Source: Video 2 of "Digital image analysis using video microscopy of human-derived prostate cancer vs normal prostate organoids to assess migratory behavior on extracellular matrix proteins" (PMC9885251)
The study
The authors grow organoids from needle cores of prostate tumours and matched normal regions of the same surgically removed glands, without confirming the identity of the cells in them. They place the organoids on dishes coated with Laminin-332 (normally secreted by prostate basal cells) or Laminin-511 (coats smooth muscle and nerve axons in the gland) and film them. Outlines are turned into binary masks to measure circularity over time.

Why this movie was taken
It is the representative example of an organoid from histologically normal tissue on Laminin-511. It is a single-panel, greyscale transmitted-light view with no fluorescent marker, at 37°C and 5% CO2. The printed clock runs from 0.0 to 52.0 hr over 105 frames, about 0.5 h apart (the methods state hourly images for up to 24 hr). Scale bar 100 µm.

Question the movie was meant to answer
How do the shape and outline of a normal-derived organoid behave over time on this coating, if they change at all?

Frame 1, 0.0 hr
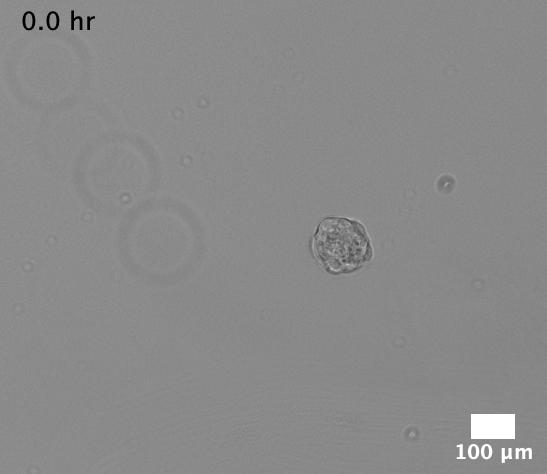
The organoid is a compact, multicellular ball grown from a needle core of histologically normal prostate tissue. Its cells were not identified, but they are presumably mostly epithelial, held together by cadherin junctions and a contractile actomyosin cortex that rounds the cluster up much as surface tension rounds a drop. Laminin-511 on the dish offers a competing attachment. In other cells, including carcinoma lines, attachment to it runs mainly through integrins α3β1 and α6β1 (PMC3538678), and if adhesion and actin-driven protrusion outweigh cell-cell cohesion, the edge cells flatten, crawl outward and pull the ball into a sheet. In the gland this laminin coats smooth muscle and nerve, so the test is whether normal-derived cells respond to a matrix beyond their own basal layer, with loss of circularity as the readout.

At the start cohesion dominates. The organoid is about 130 µm across by the printed bar, on which every size and speed here depends, and nearly round, with a sharp border and shallow bulges that are probably individual surface cells or small groups. No lamellipodia or spread cells extend onto the surrounding coating. The interior is densely granular, consistent with several stacked cell layers, and no lumen can be made out, though transmitted light could hide a small one. Whether the organoid has attached yet cannot be judged from one frame.

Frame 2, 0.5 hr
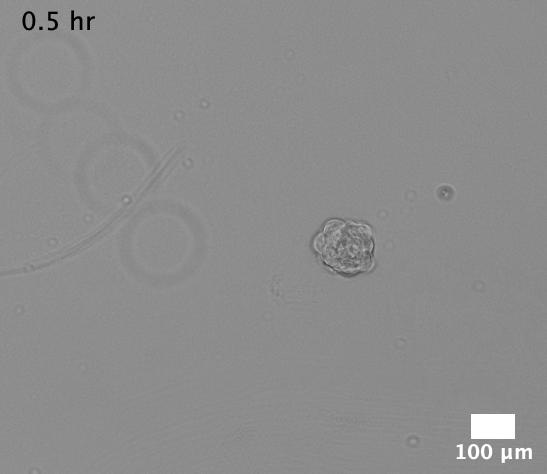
The organoid stays cohesive, but its surface cells now bulge more individually. The shallow contour has become scalloped, with rounded lobes about 20-40 µm wide, clearest along its upper and left margins. Lobes this size are probably single cells or small groups whose cortical tension rounds their free surface outward while junctions hold their sides.

The interior texture cannot be matched to the earlier pattern, and the organoid has moved several micrometres relative to the background marks. Together these suggest that it rolled or turned to show a different face, which would mean it is not yet firmly anchored to Laminin-511. Active rearrangement of the cells, or a small focus change sharpening the lobes, could contribute, and one interval cannot separate these.

The overall width is almost unchanged, and no lamellipodia or flattened cells reach onto the coating. The scalloping could lower measured circularity slightly without any migration.

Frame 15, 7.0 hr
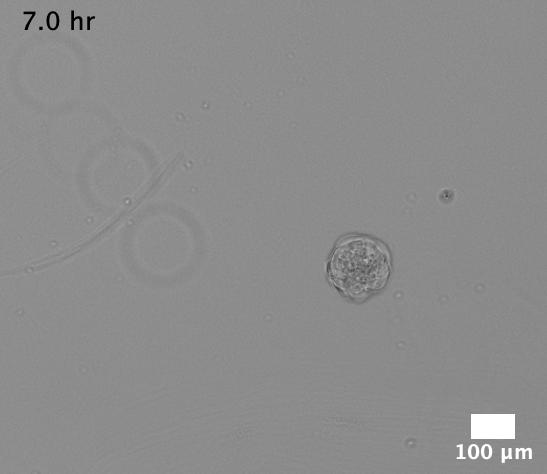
The organoid keeps remodelling its surface and moving as one cohesive body, without spreading onto Laminin-511. Its lobed margin smooths by about 2.5-4 hr, becomes lobed again at 5-6 hr with a brief elongation, and is rounder by 7 hr. This reversibility fits surface cells bulging and being drawn back in by cortical tension and junctions, although a rolling, uneven ball would also present changing outlines.

The organoid has shifted about 50 µm relative to fixed marks on the dish, in uneven steps, and its interior pattern keeps changing. This strengthens the case for weak anchorage with rolling or rotation. Cell-driven traction is possible (other epithelial spheroids rotate by coordinated crawling), but medium currents could also push a loosely held ball.

Its projected diameter is roughly 10% larger, with a clearer rim of elongated surface cells around a granular core. Slight flattening, growth or focus could explain this; no lamellipodia or outgrowing sheet is visible.

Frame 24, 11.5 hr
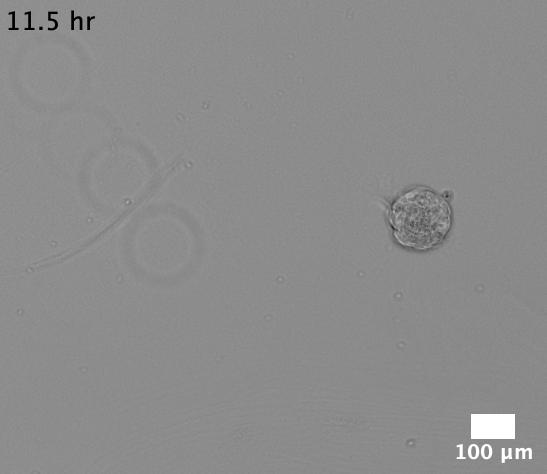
The organoid has become much more mobile while staying one cohesive ball. Its net shift between 7 and 10 hr is only about 25 µm and it hardly moves by 10.5 hr, but it then covers roughly 90 µm by 11 hr and another 70 µm by 11.5 hr. At the printed scale that burst is fast for epithelial crawling on a matrix, and with the interior pattern still changing, rolling or drift of a loosely held ball seems likelier, although cell traction could contribute.

Its surface cells also put out brief extensions. A pale, thin lobe about 45 µm long appears at 9 hr and is no longer recognisable there by 10 hr, either drawn back or turned out of view. It may be a bleb or a flattened protruding cell. At 11.5 hr a small fan of fine strands leaves the side roughly opposite the travel, perhaps retraction fibres still stuck to Laminin-511, a thin protrusion, or trailing matrix.

The body is nearly round again, so no spreading has taken hold. The particle it now touches has not moved and is not an outgrowth, though a mask could include it.

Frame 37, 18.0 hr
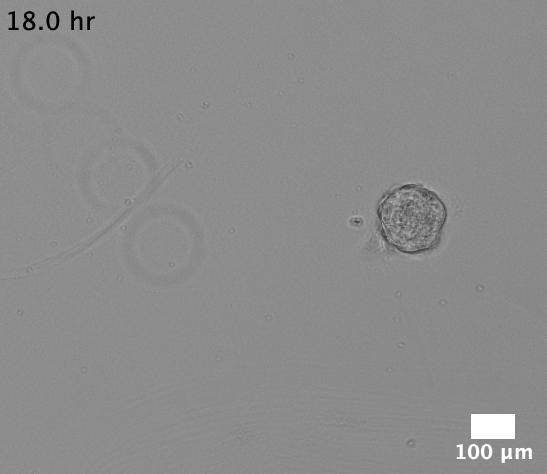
The organoid remains one cohesive body, but its mobility drops and contact with Laminin-511 may be becoming stronger. It travels roughly 65 µm by 12.5 hr, when a fan of fine strands reaches onto the dish from one side. In the next half hour the organoid moves about 80 µm toward that fan, which favours traction by an anchored protrusion over passive drift, although one interval cannot prove it. Most later steps are 10-40 µm. Its net shift is only about 20 µm, so this is wandering rather than sustained directed migration.

Its surface cells keep remodelling. The body elongates at 12-12.5 hr and again at 15-16 hr, and a smooth, pale lobe at 16 hr is gone by 17 hr. The outline then turns angular, with fine strands on two sides. One fan persists beside roughly the same patch of dish at 18 hr as the organoid edges away, which suggests local adhesion or retraction fibres, though trailing matrix is possible.

By 18 hr the body is round again and only slightly wider, so cohesion still prevails. The nearby particle, if the same one, is loose rather than fixed as I implied earlier: it moves around the organoid, perhaps carried by flow or rotation.

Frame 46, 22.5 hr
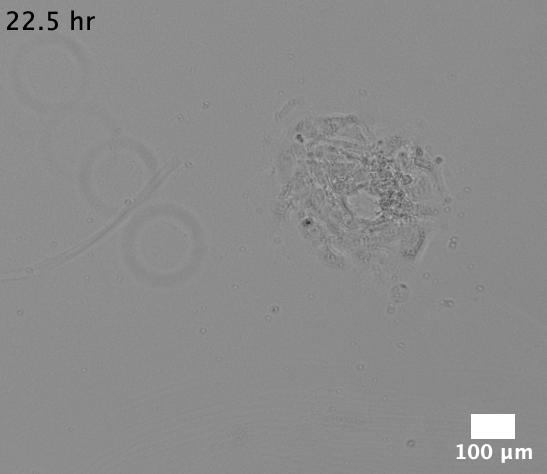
The organoid abandons its ball shape and spreads on Laminin-511, as adhesion and protrusion overtake the cohesion that rounded it. Edge cells lead: a flattened fan widens at 19 hr, and by 20 hr elongated cells reach out from that side while pale cells skirt the body elsewhere. This supports reading the 18 hr strands as adherent protrusions rather than trailing matrix.

The core gives way next. By 21 hr its sharp border is gone, and by 22.5 hr the cells form an irregular, thin patch about 410 by 350 µm, up from about 155 µm across. So fast an expansion probably combines crawling with stacked cells flattening and sliding down onto the dish; division could not supply it. The elongated, spread cells argue against simple disintegration, though some have scattered and a few may be dying.

A clear gap about 70 µm wide persists inside, perhaps an opened lumen or a hole pulled open by outward traction. A granular cluster beside it is probably unspread core.

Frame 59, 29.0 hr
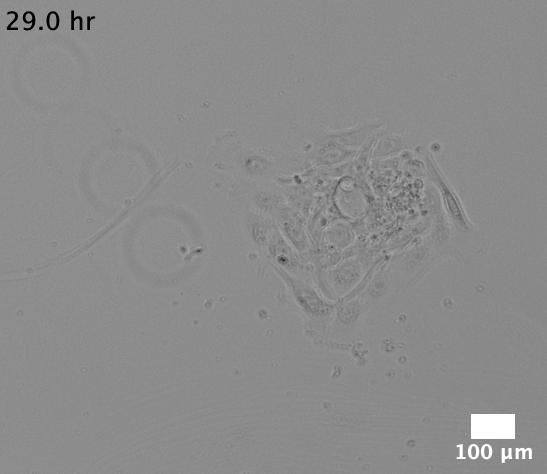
The spread organoid is becoming a loose, living sheet whose cells now move individually on Laminin-511. Flattened cells with pale, oval nuclei can be picked out, which weakens the disintegration alternative further. Expansion has slowed: the patch reaches only about 500 by 480 µm in 6.5 hr, suggesting that the fast unstacking phase is largely over and crawling now drives it.

Edge cells repeatedly polarise and change shape. A spindle forms on one flank by 24.5-26 hr, and one there is about 200 µm long by 29 hr; another extends from the lower edge at 26-27 hr and is no longer there in that form by 28 hr. They may be stromal cells or epithelial cells with loosened junctions; shape alone cannot decide.

The inner gap persists as the surrounding cells rearrange, and its border becomes smoother and rounder by 28 hr. This fits a rim under actomyosin tension or a fluid-filled cavity. The granular cluster beside it loosens, perhaps as residual core cells spread or dead material disperses.

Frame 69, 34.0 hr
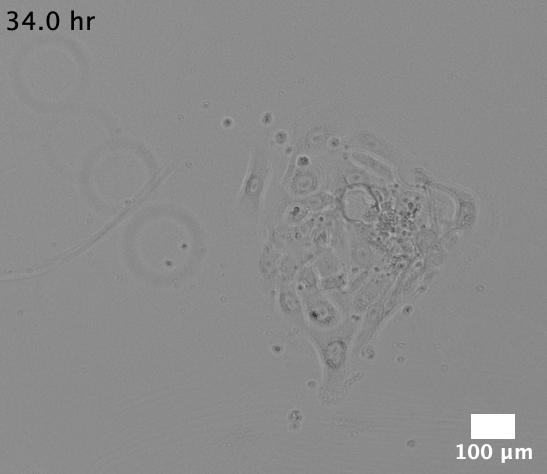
The sheet stays spread, and its cells pull one another while each keeps reshaping. Until 33 hr its overall extent changes little. A spindle about 200 µm long reaches from the lower edge at 30 hr but is no longer recognisable by 30.5 hr, while the right-flank spindle gives way to a compact cell, so single protrusions do not guarantee advance.

Between 33 and 34 hr the lower side stretches outward, making the patch roughly 600 µm long. The leading cell and the cell with the dark inclusion behind it each shift about 120 µm, while the gap moves only about 40 µm. If I have matched these cells correctly, this suggests a leader pulling coupled followers, qualifying my picture of purely individual movement.

The inner gap persists at about 80 µm. A second gap opens behind the right-flank cell by 33-34 hr, showing that gaps can form without an inherited lumen, probably by traction. The granular cluster narrows; nearby rounded bodies may be detached or dying cells.

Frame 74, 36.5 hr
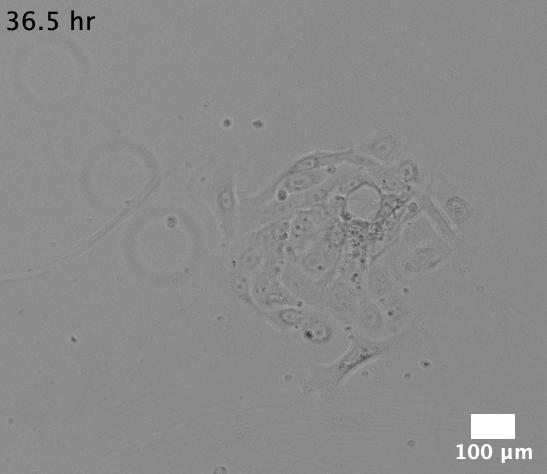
The sheet holds roughly its extent while its edge cells keep extending and withdrawing, so protrusion is now balanced by retraction rather than driving net spread. The lower leader shows this best: its tip shortens by 34.5 hr, re-extends at 35.5 hr, and the cell is compact at 36 hr and a sideways-tilted spindle at 36.5 hr. The cell with the dark inclusion does not follow it: it shifts outward as the tip shortens and sits further back when the tip re-extends. This weakens my earlier leader-and-follower reading; their coupling is loose or intermittent.

The lower point blunts and the left margin advances about 70 µm. Elongated cells come to lie along the upper margin in a smooth arc, perhaps aligned by edge tension. The right-flank cell becomes compact and seems to separate, and the second gap loses its shape, so it was transient.

The inner gap deforms at 35.5 hr but is round again by 36.5 hr, which fits a tensioned rim or internal fluid. The granular material now drapes beneath it, shifted by its neighbours or still dispersing.

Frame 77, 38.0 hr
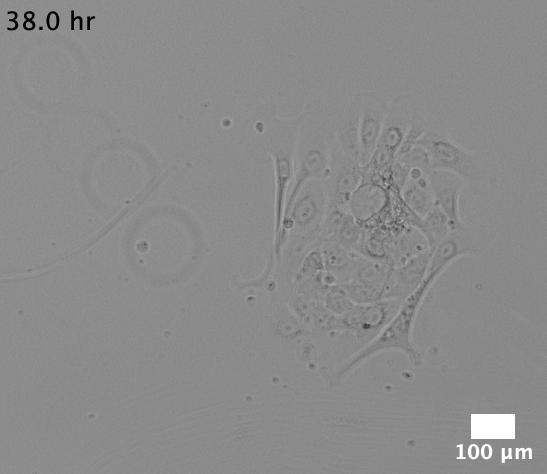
The sheet is redistributing its cells rather than expanding: the left side pulls inward while the upper margin pushes out. The outlying left cell narrows into a spindle by 37.5 hr, then shifts roughly 95 µm inward in half an hour, leaving a long hooked tail. That speed suggests actomyosin contraction after its adhesions to Laminin-511 gave way, although crawling may contribute.

Above the gap, the smooth arc breaks up by 37.5 hr. By 38 hr cells there point outward with thin lamellae, advancing about 100 µm, so any tension aligning that edge was temporary. The cell I thought was separating on the right instead spreads into the upper-right margin, if matched correctly.

The lower leader becomes compact at 37.5 hr, then highly stretched at 38 hr. Its roughly 400 µm span includes a second nucleus-like body, so it is probably two cells end to end, along a concave, tensioned margin. The gap distorts at 37 hr but soon rounds again at a similar size.

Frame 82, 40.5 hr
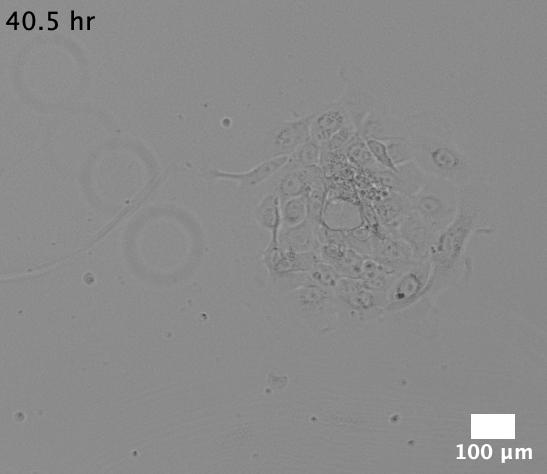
The sheet draws its lower side back in and becomes rounder while staying spread. Its lower margin retreats roughly 150 µm as the stretched edge cells shorten, then lie along the border as a taut band at 38.5-39 hr. By 40-40.5 hr these cells have shifted to the right flank, one with a broad lamella, and the cell with the dark inclusion moves about 100 µm the same way. This suggests that edge cells contract and slide along the margin, with coupling that comes and goes.

Elsewhere a spindle cell reaches outward from the upper left by 39.5 hr and persists, so retraction is local. An upper-right cell is tethered by a thin tail until 40 hr, then looks compact and detached, although a faint lamella could still connect it.

The gap moves about 70 µm and deforms repeatedly without closing. Nucleus-like or curved material crosses it at 39-39.5 hr, then clears. This weakens a simple bare hole and favours a fluid cavity or vacuole with cells above or below. The granular material loosens above it.

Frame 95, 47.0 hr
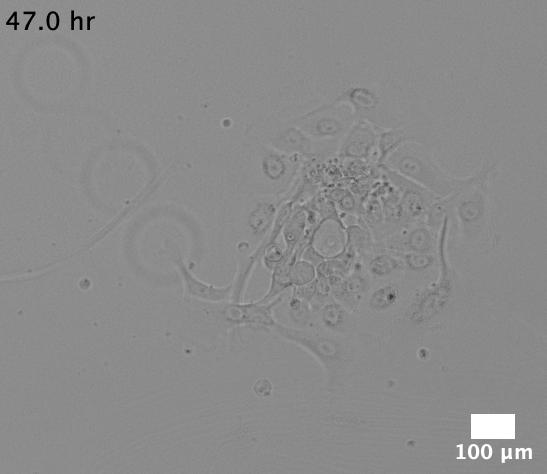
The sheet becomes a looser network as its cells pull apart at the lower left while others circulate along its edge, and at least one cell very probably divides. The sheet stays rounded through 42.5 hr, but by 46-47 hr a spindle cell with a hooked tip reaches outward. Behind it, long processes and concave borders frame bare spaces, widening the group to about 700 µm. Traction on Laminin-511 is probably opening weak junctions without severing all links.

On the right, a granular edge cell, if matched correctly, travels up the flank by 42.5 hr, then back down by 47 hr, trailing a tail about 200 µm long. The upper-right cell I called detached lies inside a smooth margin at 41.5 hr, favouring a faint lamella.

The cell with the dark inclusion is flat at 43 hr, rounds into a smooth sphere at 43.5-44 hr, and is replaced by two similar round cells side by side at 44.5 hr. Both flatten from 45 hr, and one keeps the inclusion. No chromosomes are visible, but mitosis fits best: most adherent cells loosen their matrix adhesion and round up to divide (PMC10104879). Rounded cells beside the cavity at 45.5-46 hr may be dividing too, less clearly. The sheet is therefore probably proliferating as well as moving.

The inner cavity briefly becomes smaller and lobed, then rounds again. A nucleus-like ring within it at 47 hr further favours a fluid space or vacuole overlapping a cell.

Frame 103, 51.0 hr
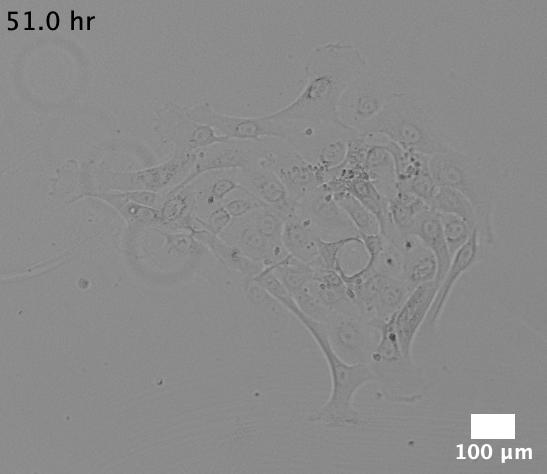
The sheet reconnects and then expands again as several edge cells advance on Laminin-511 while staying linked to the cells behind. The lower-left bare spaces are filled by 48.5 hr, so the looser network I described was temporary. Followers occupy the ground behind the leading cells, and the patch widens from about 740 to 1000 µm across.

The left front gains about 190 µm between 49.5 and 51 hr, ending in a thin ruffled lamella above converging elongated cells. The upper cell spreads a broad lamella outward with its tail stretched behind, and the lower leader braces on a splayed foot. Concave borders between these points probably carry contractile tension between adhesions. On the right, the granular cell elongates beside the cell with the dark inclusion by 51 hr.

The cavity stays about 80 µm wide. By 50.5-51 hr, its rim is drawn into pointed corners, as if one or more stretched cells wrap a fluid space. The ring inside has gone, so it probably was a passing overlap.

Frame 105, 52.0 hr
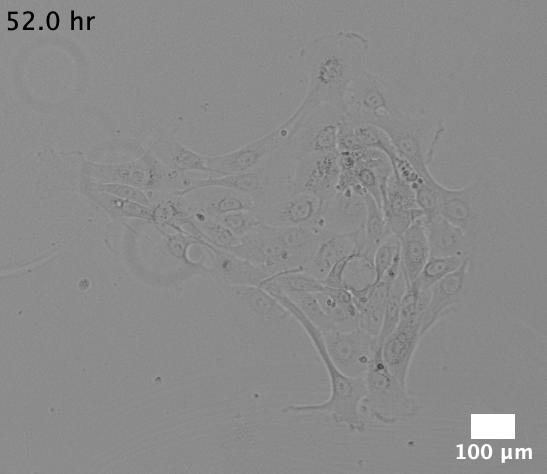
The sheet becomes more angular as its outward points keep pulling on Laminin-511 and the margins between them draw in. The upper cell's nucleus moves about 50 µm toward its lamella, which itself advances less, so the cell body is catching up with its front. The left lamella gains roughly 35 µm. At the bottom, the leader stays planted but sends a thin arm about 100 µm sideways, while the inclusion-bearing cell moves about 75 µm down beside it. A lamella at the upper right extends at 51.5 hr and withdraws by 52 hr, leaving a concave edge and a strand, perhaps a retraction fibre.

The cavity keeps its size, but its corners soften as a nucleated cell lies against one side, so the pull on its rim was temporary. A clear, round body about 40 µm wide appears at the lower left by 52 hr, possibly a vacuole or bleb.

The movie ends with the original ball converted into a motile, loosely coupled sheet; it has not re-formed a ball. Cell identity remains unknown.

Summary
The organoid's shape depends on a balance: junctions and cortical tension round the cluster, while adhesion to Laminin-511 and actin-driven protrusion flatten it. None of these molecules is visible, so that mechanism is inferred. Cohesion dominates until about 18 hr. The ball remodels its surface, changes outline reversibly and wanders, fastest at about 10.5-13.5 hr, probably by rolling or drift with some cell traction. Fine strands at 11.5 and 12.5 hr, the second followed by a move toward them, and more persistent ones by 18 hr may mark its first adhesions.

From 19 to 22.5 hr the balance tips: a fan of edge cells flattens, and the core unstacks into a thin patch. By 29 hr the cells form a living, loosely coupled sheet. It alternates between angular shapes under traction (34 hr), a more compact body (40.5 hr) and looser networks (46-47 hr). One cell rounds and very probably divides at 43.5-44.5 hr. After 48.5 hr the sheet reconnects and expands to about 1000 µm by 51 hr, with broad lamellae and concave margins at 52 hr. The ball never re-forms.

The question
The movie answers this clearly for one organoid: its outline does change, late and profoundly. On rough outlines I measured, circularity is mostly 0.8-0.9 until about 14 hr, slips to roughly 0.6-0.8 by 18 hr as strands and fans join the outline, falls to about 0.4-0.55 by 22.5 hr, and then varies between about 0.2 and 0.55 without sustained recovery. The rounder look at 40.5 hr barely registers, because single processes keep the perimeter long. These are not the authors' masks, so only the trend should be trusted.

Analysis limited to 24 hr would catch the collapse but miss most sheet behaviour. The study's other example movies show that spreading is not peculiar to normal tissue on this coating: a normal-derived organoid on Laminin-332 spreads between 11.5 and 17.5 hr, tumour-derived ones spread by about 8-9 hr on either laminin, and RWPE-1 spheroids spread on both. With one example each, the differences in timing cannot be assigned to tissue or coating.

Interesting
1. Spreading follows a long lag, then takes only a few hours. The organoid may need to anchor, express integrins or loosen junctions first. The lag is clear; its cause is not. Test with integrin α6/α3 or β1 blocking, myosin inhibition and live actin imaging, against uncoated dishes.

2. A cavity about 80 µm wide by the printed bar survives from about 21.5 hr amid heavy rearrangement. It could be a retained lumen, a giant vacuole or a tensioned hole. I moderately favour fluid enclosed by cells; a similar clear space appears beside a granular core in the tumour-derived organoid on Laminin-511. Test with confocal membrane imaging, apical and junction markers, and medium dye.

3. The printed bar is probably too short. It makes the nuclei about 40 µm wide, two to three times a typical nucleus. In the RWPE-1 movie on Laminin-511, nuclei span a similar number of pixels but the 100 µm bar is three times as long, giving about 13-15 µm. If that scale applied here, the ball would be about 45 µm across, and all distances and speeds would shrink about threefold, leaving circularity unchanged. Nor do cells seem to be missing: about 40 nuclei are visible late, and the starting ball has the volume of only about 15 of the rounded daughter cells at 44.5 hr. Enlarged or senescent cells remain possible, though the probable division argues against senescence in at least that cell. Test by checking calibration and counting stained nuclei, with p63, keratin and vimentin to identify the cells.

